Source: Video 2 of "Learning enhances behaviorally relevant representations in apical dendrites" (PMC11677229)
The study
The authors train awake, head-fixed, water-restricted mice to tell apart air puffs that deflect the whiskers in two directions. One direction (CS+) is paired with a water drop 0.5 s after puff onset; the other (CS-) is not. They image calcium in apical tuft dendrites of layer 5 pyramidal neurons across training days.

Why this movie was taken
Two-photon imaging sees only one thin plane, so the authors also used SCAPE, a fast light-sheet method that images a volume, in two mice. Rbp4-Cre mice carry virally delivered, Cre-dependent GCaMP6f in layer 5 neurons (shown in grey, brighter when calcium rises). Top panel: maximum projection seen from above (horizontal extent). Bottom panel: maximum projection from the side (depth). Volume 300 × 1050 × 234 µm, 10 volumes per second, played in real time. Scale bar 100 µm. The labels 'CS+' and 'CS-' appear at stimulus onset. Which training session is shown is not stated.

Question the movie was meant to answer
Where and when does dendritic calcium change within the imaged volume during a behavioural session, and how does this relate in time to the stimuli, if at all?

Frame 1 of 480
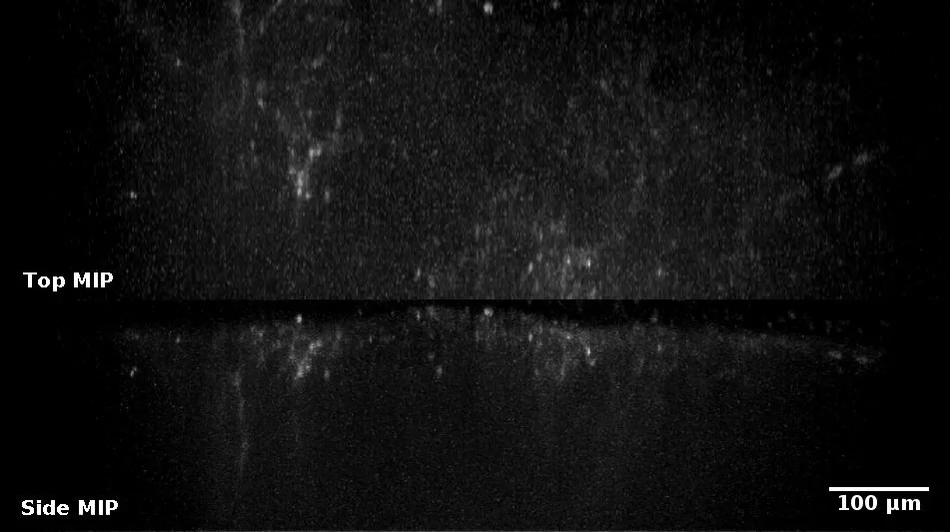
Layer 5 pyramidal neurons of barrel cortex carry their output from somata deep below this volume, but each sends an apical trunk up to layer 1, where it branches into a tuft just under the pia. Whisker signals mainly reach the lower dendrites, while tufts receive long-range input from motor and higher cortex, thalamus and neuromodulatory axons. In other work, strong tuft input, especially when paired with back-propagating spikes, opens voltage-gated calcium channels and NMDA receptors, and the resulting calcium entry can drive bursts. GCaMP6f reports that entry, rising within tens of milliseconds and decaying over several hundred. The experiment asks when and where these events occur around rewarded and unrewarded puffs.

At this moment no stimulus is marked and most tufts appear quiet, with dim, diffuse fluorescence across the volume. Two clusters of brighter branches lie in the superficial band of the side view, probably parts of individual tufts or small groups of them, and one thin trunk descends beneath the tissue near the first cluster. These could be in a calcium event, or simply express more indicator; one frame cannot separate the two. The small round spots at the surface may not be dendrites at all.

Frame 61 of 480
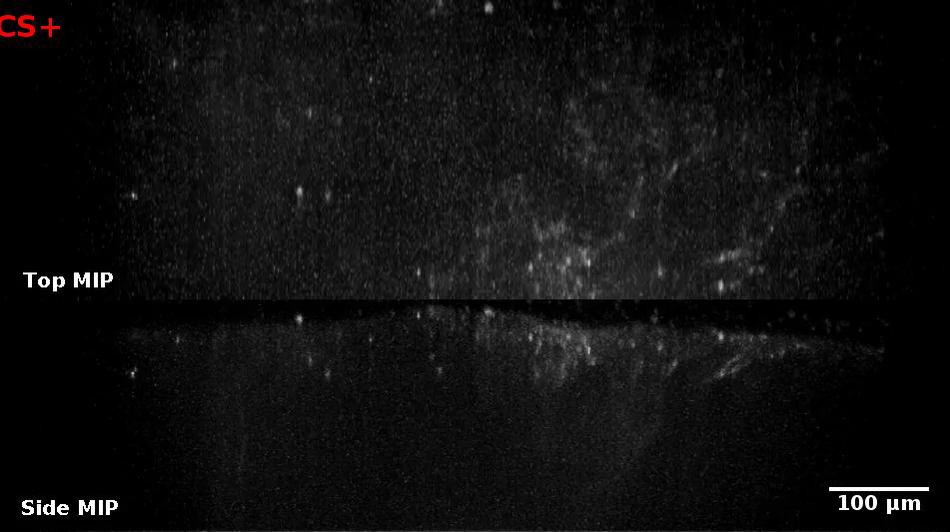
Individual layer 5 tufts fire brief calcium events at different times during the two seconds before the puff, so this activity needs no stimulus. The first cluster gains branches and a brighter trunk within 0.2 s, then loses half of that signal in the next 0.2 s. Much of its early brightness was therefore calcium rather than indicator level. At about 0.4 s branches of another tuft flash beyond the central cluster, with thin processes descending below them, while two segments near the far edge stay lit for over a second. The first trunk and nearby branches fire again at about 1.6 s, now without the neighbouring cluster that was bright at the start, so probably at least two neurons lie there. Trunk and tuft brightening together suggests a cell-wide event, such as back-propagating spikes joined by a dendritic calcium spike, though the order is unresolved.

The central cluster briefly gains discrete branches at 1.6-1.7 s but never goes dark, suggesting high baseline fluorescence plus some activity. At the CS+ label the first cluster is dark, while oblique branches beyond the central cluster are lit. They had started to brighten just before the label, so the puff probably did not start that event. The steady round spots do not behave like active dendrites.

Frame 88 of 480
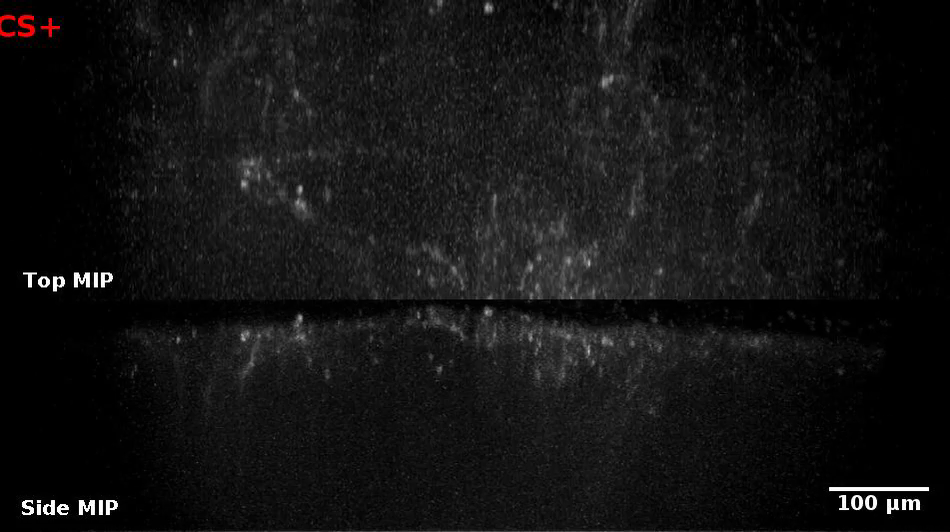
Tufts spread across the volume begin to take up calcium about 0.4-0.5 s after CS+, close to when the water is due, and the response keeps building. The oblique branches lit at the label only fade and are nearly dark by 0.2-0.3 s; with no further rise, their event more likely began before the puff than because of it. A slight tissue shift around 0.3 s could hide a little signal.

Diffuse fluorescence then rises, and a branch at the central cluster's near edge starts to brighten, more than doubling by 0.8 s. A beaded branch beside the round spots and fine branches farther out join by 0.6-0.7 s, and by 0.9 s a process descending from the first group lights too. GCaMP6f rises faster than this, so repeated events and staggered recruitment probably add up.

The onset is slower than the first whisker volley but not too slow for puff-driven activity. In a pole-detection task, layer 5 tuft signals in barrel cortex peaked about 0.58 s after whisker contact, and a later peak moved with reward time [PMC7001879]. Puff, reward, licking, arousal or self-generated whisking could all contribute here, and one trial cannot exclude coincidence.

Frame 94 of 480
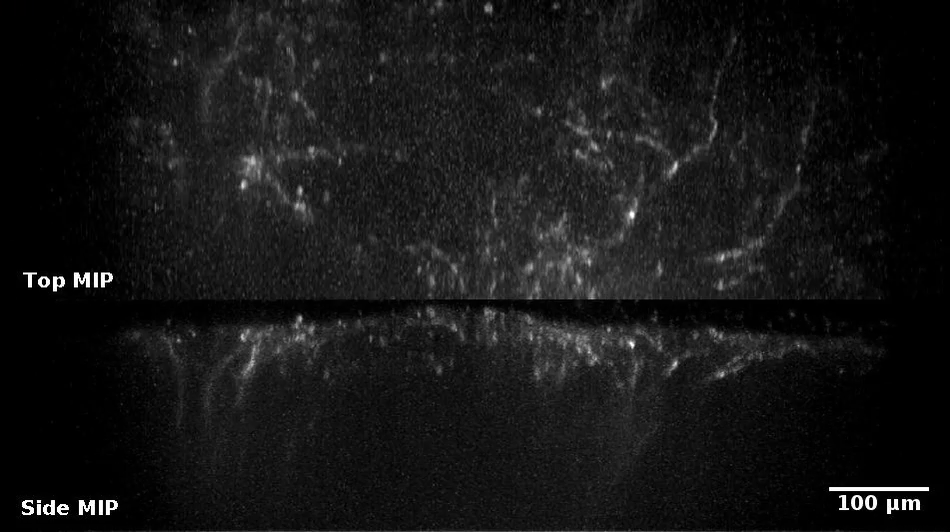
Whole apical tufts are now in calcium events about 1.1 s after CS+ onset and 0.6 s after the water was due, and the response has grown from scattered segments into widespread, branch-spanning activity. Beyond the central cluster, faint segments strengthen over just 0.2 s until a forked arbor is lit along its length, with a second long dendrite farther out. A short segment near that dendrite fades meanwhile, so the tufts are not rising and falling as one.

On the first cluster's side, several trunks now stand out beneath lit branches, and fainter ones appear under the forked arbor. Calcium filling trunk and branches together suggests cell-wide events, probably bursts of back-propagating spikes with regenerative dendritic calcium entry, more than isolated synaptic inputs. The climb over several volumes fits repeated spiking that adds calcium faster than it is cleared. The thick base of the central cluster changes little, so recruitment is selective. Licking, reward or arousal could supply a shared drive, as could a late phase of the puff response; the movie shows none of them.

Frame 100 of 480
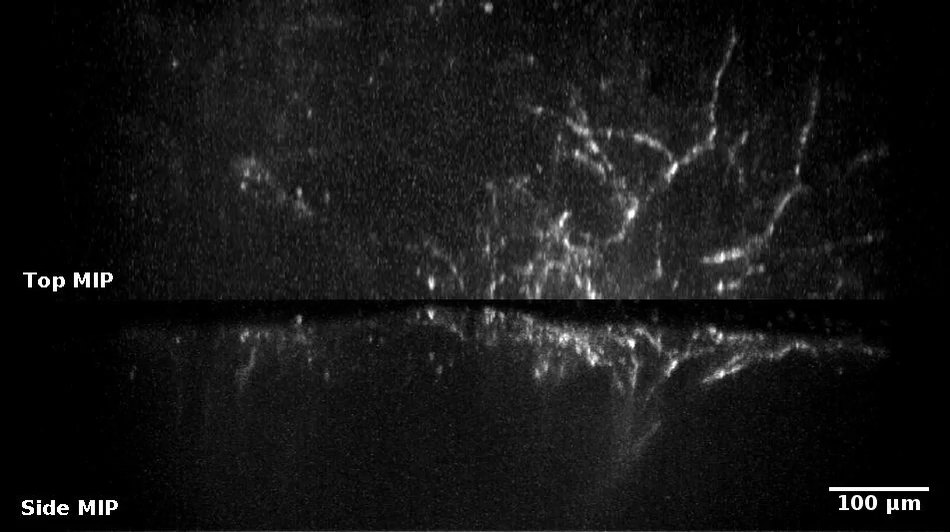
The response has split by about 1.3 s after CS+: tufts beyond the central cluster are still accumulating calcium, while those on the first cluster's side are clearing it. Over 0.2 s the forked arbor brightens steadily and its gaps fill in, and the long outer dendrite strengthens along with fainter branches farther out. Meanwhile most branches and trunks near the round spots dim or disappear. That fall is about as fast as GCaMP6f decays once calcium entry stops, whereas the continuing rise needs renewed entry, probably from sustained bursting. Any shared drive therefore seems to recruit cells for different durations, or reaches them at different times.

In depth, the forked arbor's limbs slope down toward one another above a deeper oblique process, which brightens with them. They are probably branches of one layer 5 neuron with its trunk active too, although projection can overlay neighbours. Branches at the far edge of the central cluster also brighten, including one that appears continuous with the forked arbor.

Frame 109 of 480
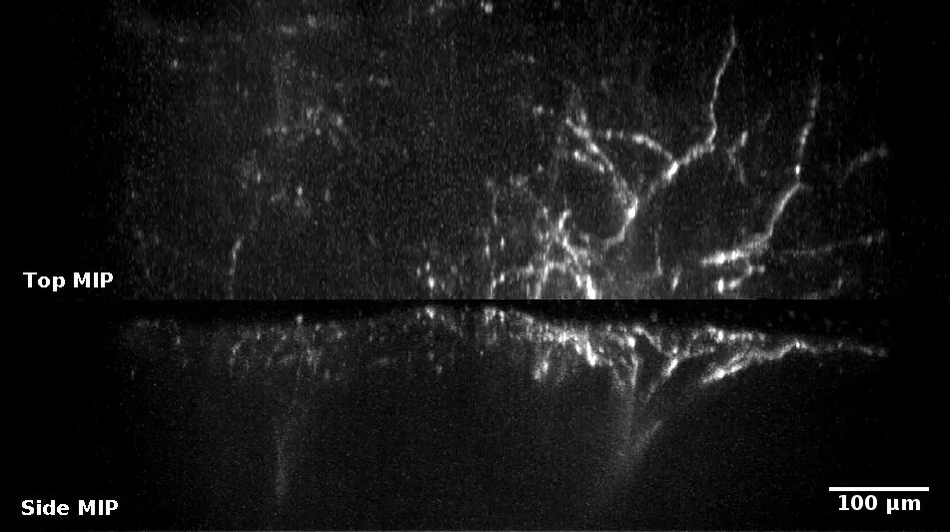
About 1.6 s after CS+ onset, the large tuft beyond the central cluster reaches high calcium while another cell joins on the first cluster's side. There, the oblique branch and its clustered segments keep fading. Over the last 0.2 s scattered fine branches, a separate branch at the volume's edge and a long trunk light together. Trunk and branches appearing together again favour a cell-wide event, probably in a different layer 5 neuron from the one that just faded, so recruitment is still staggered.

The forked arbor's climb levels off: its outer limb has held a steady level for about 0.2 s. Continued spiking probably balances calcium clearance, though indicator or display saturation could also flatten the brightest parts. The forked arbor, the outer dendrite and the far-edge branches rise in step, and in depth they slope toward the same oblique process. One neuron with a tuft about 300 µm wide could explain them all, although tightly synchronized neighbours remain possible.

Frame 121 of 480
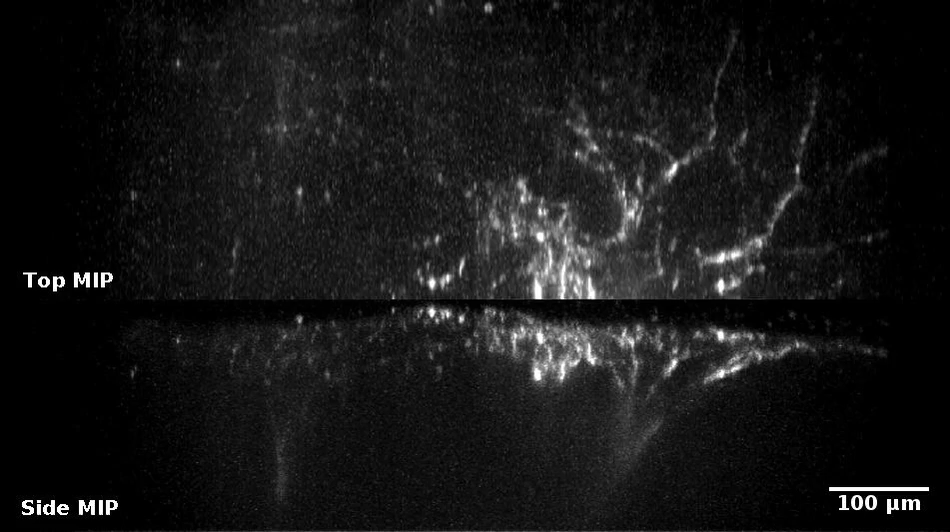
Activity passes from one large tuft to another about two seconds after CS+ onset. The forked arbor stays within a tenth of its peak for roughly 0.4-0.5 s, then begins to lose calcium at about 1.9 s. From about 1.8 s, thick stems at the volume's edge, fine branches on the central cluster's near side and beaded branches beyond it brighten together, and a second deep process appears beside one already lit. This joint gain probably reflects another layer 5 neuron starting to burst, though crowded projections could hide several.

The thin outer limbs of the forked arbor and the far end of the outer dendrite dim first, losing about half their signal within 0.2 s. The thicker segments nearer the stem lag in both. A joint fall suggests that bursting stopped across one cell, with fine branches clearing calcium sooner. It also argues against fixed, high indicator expression. Brain motion is a poor explanation, because the steady spots hold their positions.

On the first cluster's side, the edge branch and the trunk fade at nearly the same rate, so they may belong to one cell.

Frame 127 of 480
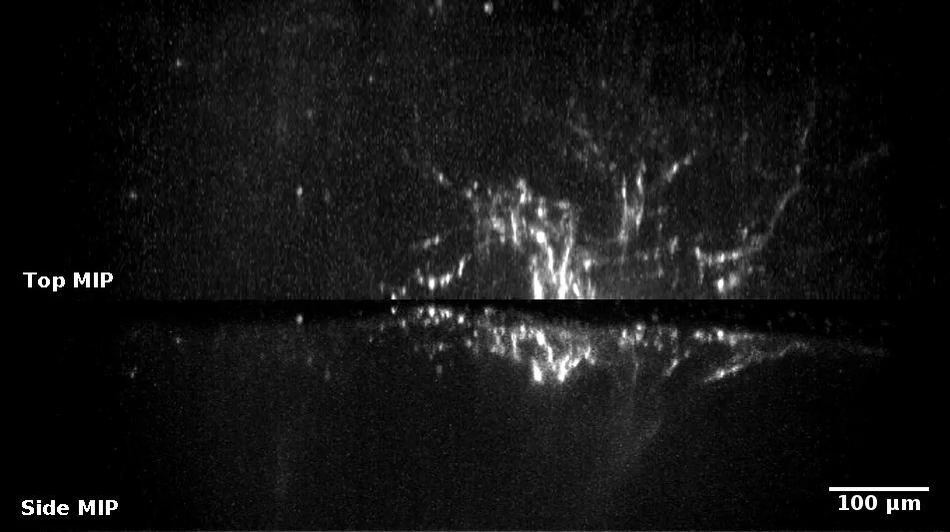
Two layer 5 tufts move in opposite directions about 2.2 s after CS+ onset: the forked arbor clears its calcium while the arbor rooted in the central cluster keeps filling. Over 0.2 s the forked arbor's outer limbs and the outer dendrite's far end lose much of their remaining signal, and the deep oblique process and the trunk on the first cluster's side fade with them. Losing trunk and tuft signal together fits cells that stopped bursting. The branch linking the forked arbor to the central cluster fades too, suggesting it belongs to that arbor.

Meanwhile the thick central stems, a thin branch at the cluster's near edge, beaded segments beyond it and a pair of segments beside the forked arbor's stem all strengthen. The paired segments brighten while that stem dims, so they probably belong to the central arbor and only overlap the other in projection. Because these widely spaced branches gain together, one broad tuft or a tightly synchronized group is being recruited. The CS+ response is therefore being handed on rather than simply ending.

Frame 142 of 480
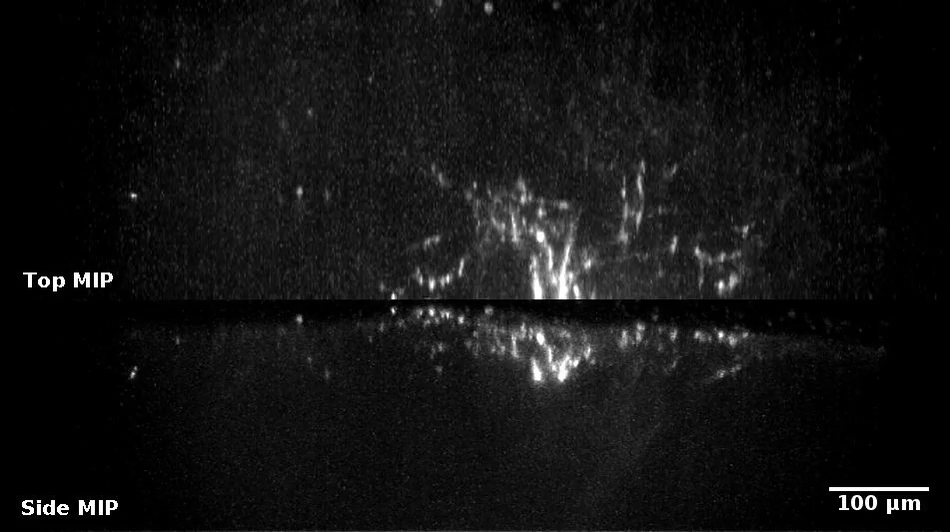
The central arbor reaches its peak about 2.4-2.5 s after CS+ onset, then starts to clear. Its thick stems, the thin near-edge branch, the beaded segments and the paired segments near the forked arbor brighten together and dim together across about 350 µm. That shared time course fits one wide layer 5 tuft, with its trunk perhaps just outside the volume because the stems meet its edge. Synchronized neighbours remain possible, and the brightest stems reach the display's limit, so their true peak may be flattened.

At about 2.4 s parts of the forked arbor and outer dendrite also brighten modestly, together with their deep process. This joint gain probably reflects a few more spikes in that cell, or a short shared drive. Over the next 0.3 s its outer limbs and the outer dendrite's far end fade, at a pace consistent with GCaMP6f decay without much new calcium entry. The trunk on the first cluster's side has already gone. The central arbor's thick stems keep the most signal as its thin branches dim.

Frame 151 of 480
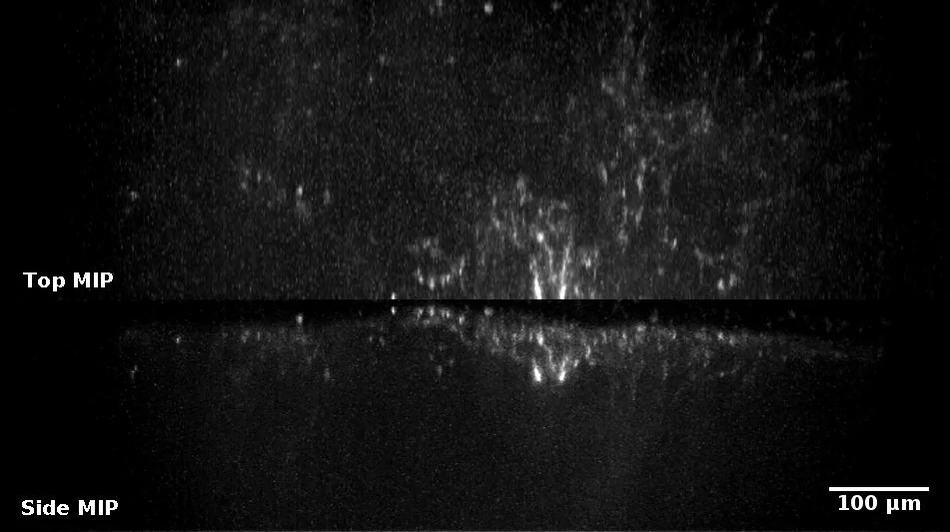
A faint, widely spread group of layer 5 branches takes up calcium about three seconds after CS+ onset, just as the large arbors finish clearing theirs. Over the last 0.2-0.3 s a mesh of fine branches emerges past the forked arbor, where tissue had been almost dark. A dim patch also returns on the first cluster's side, where the beaded branch was active about a second after CS+. In depth, both add scattered points along the superficial band, as expected for tufts near the pia.

The forked arbor, outer dendrite and much of the central cluster keep fading, so a general brightening is unlikely, and landmarks hold position well enough that motion is a poor explanation. The dim, widely spread onset probably reflects a shared input recruiting many cells with few spikes each. No new stimulus is marked, so spontaneous activity or an unseen behaviour, such as licking, could be responsible.

The thick central stems lose signal too, so residual calcium contributed to their persistence, although they remain the brightest structures.

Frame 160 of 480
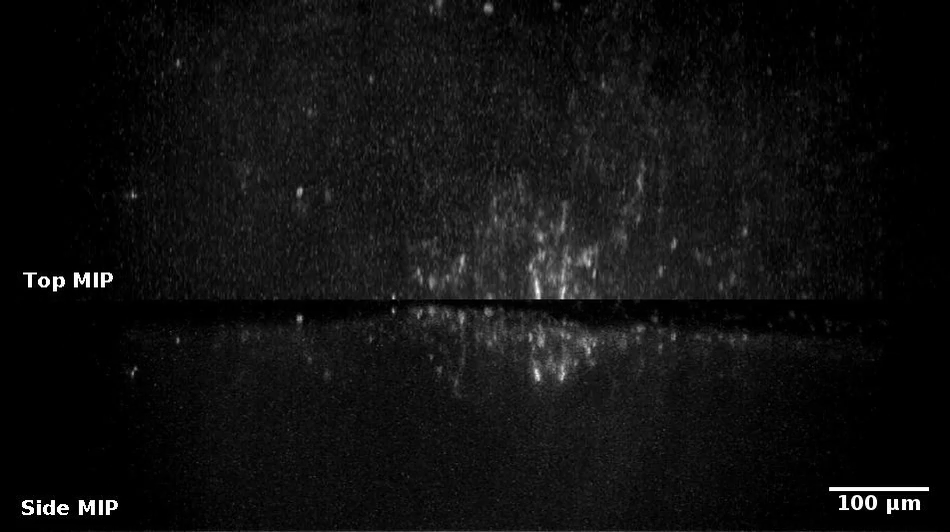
The widely spread uptake was brief: the fine mesh past the forked arbor loses most of its calcium within 0.2-0.3 s, and the dim patch on the first cluster's side fades with it. It did not grow into a sustained response like the earlier one, which fits a short shared input adding only a few spikes per cell.

A smaller, local group then becomes active about 3.2 s after CS+ onset. A trunk appears beneath the cluster's near edge within a single 0.1 s volume, along with a strengthened branch above it, and an oblique branch beside a central stem is lit. Trunk and branch lighting together suggests at least one cell-wide event, although slight motion could shift thin processes into clearer view. The trunk is already dimming 0.1 s later, as expected after only a few spikes.

Meanwhile both thick central stems dim, so calcium contributed to their brightness as well as indicator content. No new stimulus is marked, so this activity is probably spontaneous or tied to unseen behaviour.

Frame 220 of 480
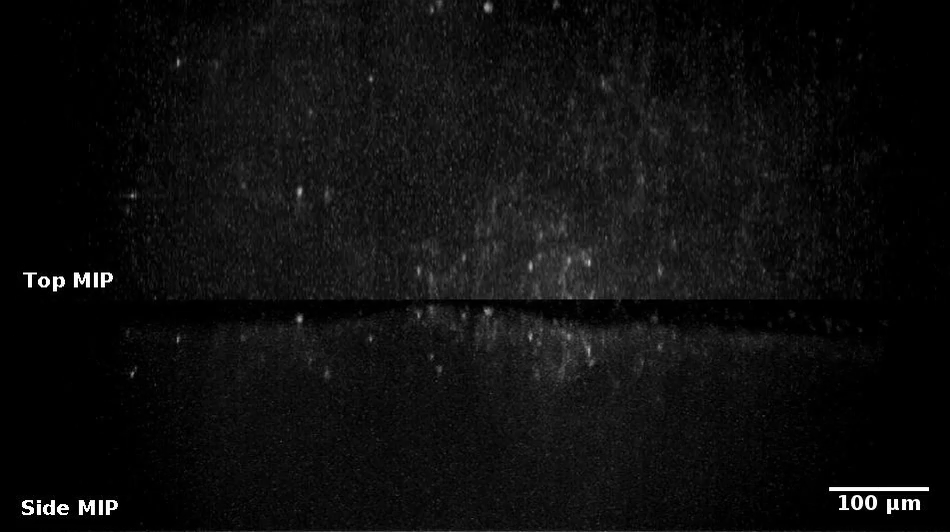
The layer 5 tufts settle toward a quiet state by about 5.3 s after CS+ onset, after several short bursts of renewed activity. The local group fades first. Then, at about 4.0 s, the forked arbor and the long outer dendrite brighten together again, with the deep oblique process below them and a smaller gain in the central stems. The pattern closely matches the earlier large response but is far weaker and mostly gone within 0.3-0.4 s, so the same neuron probably fired a few spikes without sustained bursting. That it repeats as a unit strengthens the case for one wide tuft.

At about 4.5 s a fine mesh farther out flashes for a volume or two, and around 5.1 s faint segments return on the first cluster's side. No stimulus is marked near these events, so spontaneous network activity or an unseen behaviour such as whisking is the likelier source.

The central stems fade until they barely stand out, leaving a thin branch and a few spots. Their brightness was therefore mostly calcium rather than high indicator content. The round spots hold position, although the stems lie at the volume's edge, where slight tissue drift could also hide them.

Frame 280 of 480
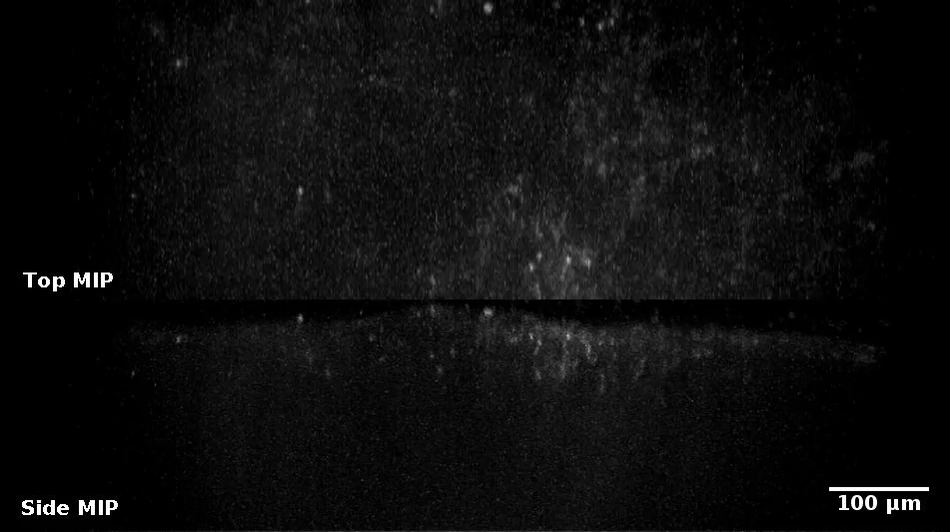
The layer 5 tufts stay mostly quiet here, but the recording is not continuous. From about 5.4 s after CS+ a faint patch of fine branches on the first cluster's side takes up calcium, with dim processes beneath it in depth, and it peaks at about 5.8 s. Trunk-like and tuft signal together suggests a few back-propagating spikes. Its clearance is barely seen: 6.0 s after CS+ the patch vanishes within one 0.1 s volume, faster than GCaMP6f can decay, as diffuse fluorescence drops by about a seventh and the tissue shifts slightly. The movie almost certainly cuts to another trial there.

In the new segment most tufts are dim. A fine mesh past the forked arbor's position emerges about 0.8 s after the cut and strengthens over the next 0.4 s, with segments lighting at the far edge. The build-up probably reflects sparse, repeated spiking in many thin branches. The mesh outlines a round dark gap, probably a blood vessel or its shadow.

The central cluster fluctuates modestly. Nothing matches the large CS+ response, so low activity like this arises without a marked puff.

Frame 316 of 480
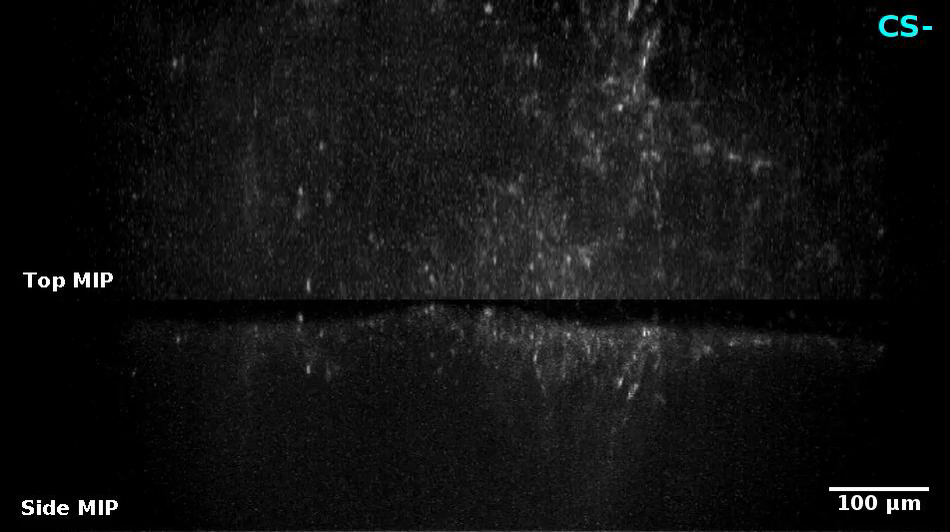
Layer 5 tufts across the volume become active together within about 0.2-0.3 s of CS-, so widespread recruitment does not need water delivery. The earlier mesh has cleared by about 0.4 s before the puff, leaving a quiet baseline, and little changes in the first 0.1 s after the label. Fine branches beside the vessel-like gap and an oblique branch farther out then take up calcium, with a deep process below them. By 0.5 s these have strengthened and spread along connected branches, diffuse signal has risen in the central cluster, and segments light on the first cluster's side, one of them deep.

Deep and superficial signal appearing together suggests cell-wide events, probably back-propagating spikes with dendritic calcium entry. The build-up fits repeated spiking and staggered recruitment.

This begins sooner than the CS+ response, and before water would be due even on a rewarded trial. Whisker-evoked drive, puff-evoked arousal and whisking are all plausible; in another whisker task tuft signals peaked about 0.58 s after contact [PMC7001879]. Reward cannot explain this onset, though one trial each cannot separate stimulus-locked from coincident events.

